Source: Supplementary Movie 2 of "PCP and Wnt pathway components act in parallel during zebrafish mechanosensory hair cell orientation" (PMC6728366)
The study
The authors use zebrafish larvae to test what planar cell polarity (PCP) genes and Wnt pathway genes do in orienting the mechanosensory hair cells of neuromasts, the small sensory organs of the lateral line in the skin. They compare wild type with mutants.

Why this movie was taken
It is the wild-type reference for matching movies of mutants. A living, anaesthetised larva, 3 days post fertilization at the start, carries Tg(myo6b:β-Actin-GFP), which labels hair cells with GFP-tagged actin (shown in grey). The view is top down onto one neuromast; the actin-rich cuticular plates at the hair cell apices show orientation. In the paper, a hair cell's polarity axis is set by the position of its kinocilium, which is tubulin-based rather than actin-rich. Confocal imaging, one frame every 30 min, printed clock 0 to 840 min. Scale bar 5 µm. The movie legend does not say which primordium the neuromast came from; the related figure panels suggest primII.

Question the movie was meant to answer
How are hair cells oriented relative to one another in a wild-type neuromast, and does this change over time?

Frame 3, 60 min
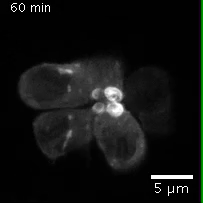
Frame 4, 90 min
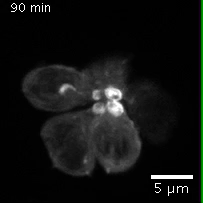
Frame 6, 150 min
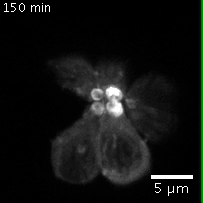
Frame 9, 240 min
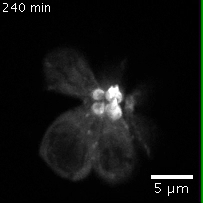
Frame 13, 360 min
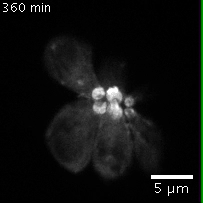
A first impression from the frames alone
Both cuticular plates of a new pair appear to arise from one shared actin patch at the cell-cell interface. Seen: a small apical actin patch appears beside the mature plates at about 90-120 min, before or as a seam becomes visible between the two bodies at 150 min. The seam runs to this patch. The patch broadens, becomes X-like at 270 min, and resolves into two small apices with arcs or rings at 300-360 min. Known: in other epithelia, the midbody or last sister contact can mark where a new apical surface forms. Inference: the site left by division could seed both plates and give them a built-in facing geometry, to which Emx2 and PCP proteins then add the direction of polarity. The notes treated the patch only as two unresolved apices.

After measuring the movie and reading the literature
New hair cell tops first appear unresolved
When a pair of fish hair cells forms, their actin-rich tops first look like one small bright spot and later become two rings, but the first spot sits where one cell's top will be rather than midway, so a shared origin is not shown.

Hair cells of the lateral line are added as sister pairs whose actin-rich tops end up side by side. The first reader proposed that both tops of a new wild-type pair grow from one patch at the sisters' contact, perhaps the division site.

The test this needs came out against it. If the patch were on the interface, it should lie over the later gap between the two plates. Measured against the mature plates, it lies over the later upper plate at 90-180 min (fraction -0.08 to 0.08, where 0.5 is the gap), moves part of the way to the gap at 210-270 min (0.29-0.39) and never reaches it. Between 210 and 300 min it sits on the upper side of the cleft. At 150-180 min it already has two unequal sub-lobes, and at 90-120 min no seam is visible. The caveat is that cells may shift relative to the mature plates. Depth, mitosis, midbody and junctions cannot be tested in this movie.

What is seen is a real change. One patch, 0.74 um wide at 120 min, lengthens to 2.08 um along the pair axis by 270 min, has no clear dip until 300 min, and becomes two rings 1.4-1.7 um apart at 330-420 min. At 270 min its waist is brightest. It is not drift or glow from 120 min on; its onset at 90 min follows three badly compressed frames.

Across the three actin movies, an unresolved patch that becomes two rings is clear in 2 of 4 assessable pairs (wild-type third pair, first pair in the wnt11f1 mutant), partial in 1 (second wnt11f1 pair), and absent in 1 (vangl2), where two separate apices appear one after the other, with uncertain pairing. These counts are too small for any statement about genotype.

The likeliest account, at about even odds, is that the two sister tips reach the same apical spot unequally, upper first, then touch and widen. Ohta et al. described such protrusions with a tubulin marker, and a delay in the Emx2-positive sister. Equal touching tips remain possible. A shared seed or division remnant has precedents in other tissues but no support here.

The source paper's Fig. 4d shows this pair only from 390 min, as two plates; Fig. 1 and Supp. Fig. 4 do not show emergence. What is left is a modest actin view of a known behaviour. A 2-5 min movie with junction and midbody markers, one sister labelled, and good depth would settle it.

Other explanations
(1) Two roughly equal tips that touch from the start, unresolved (about 30%). For: patch near the organ midline, lengthens along the pair axis, bright waist at 270 min, Movie 3 pair 1. Against: early position on the upper plate, unequal sub-lobes; relative cell movement could explain the position. (2) One shared junctional patch or division remnant seeding both plates, the reader's idea (about 10%, of which midbody about 5%). For: precedents in other tissues (PMC7062744, PMC4976216). Against: early patch off the gap in wild type, no mitosis or midbody seen, Movie 4 not showing it. (3) Apex inherited from an undivided progenitor (about 7%). For: body looks single at 60-120 min. Against: two overlapped bodies would look alike; body area is 33-45 um2 throughout 30-210 min with no step. (4) Glow, drift or compression (about 3%): from 120 min a dark line separates patch and plate, position is stable against the plates, and the patch continues into rings; the 90 min onset itself is weak because frames 1-3 are degraded.

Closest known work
Nearest, opened: PMC7806267 (Ohta et al. 2020). Same organ and partly the same actin reporter: nascent sisters send a protrusion to the apex beside mature hair cells 18-33 min after division and pivot there; Emx2 delays it in one sister. Left as new: only the actin view of the tips turning into two plates over about 4 h, in 2-3 of 4 pairs. PMC7062744 (opened): cytokinetic bridges mark the lumen site in Kupffer's vesicle and ablating them disrupts it; other organ. Abstract only: PMC4976216 and PMC9753465 (midbody-dependent and division-independent apical sites), PMC7535933 (mouse utricle centrioles). Kozak et al. 2020 and Erzberger et al. 2020 are leads from memory, not read.

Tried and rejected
Missing test now run: where the early patch lies relative to the final plates; it came out against a patch on the gap, and I lowered the equal-touching-tips account from about 70% to 30%. My earlier statement that the cleft 'points at' the patch was too generous: the patch sits on the upper side. Tests that cannot be run here: midbody or junction marking, depth, mitosis timing (no step in body area or angular profile; 30 min sampling), ownership of the early patch. Gaussian fits are unstable at 90, 210 and 240 min and BIC treats smoothed pixels as independent. The waist and centroid references differ by up to about 0.5 um, so the offsets are approximate. The dim fourth wild-type pair has no readable apex. All ten searches used.

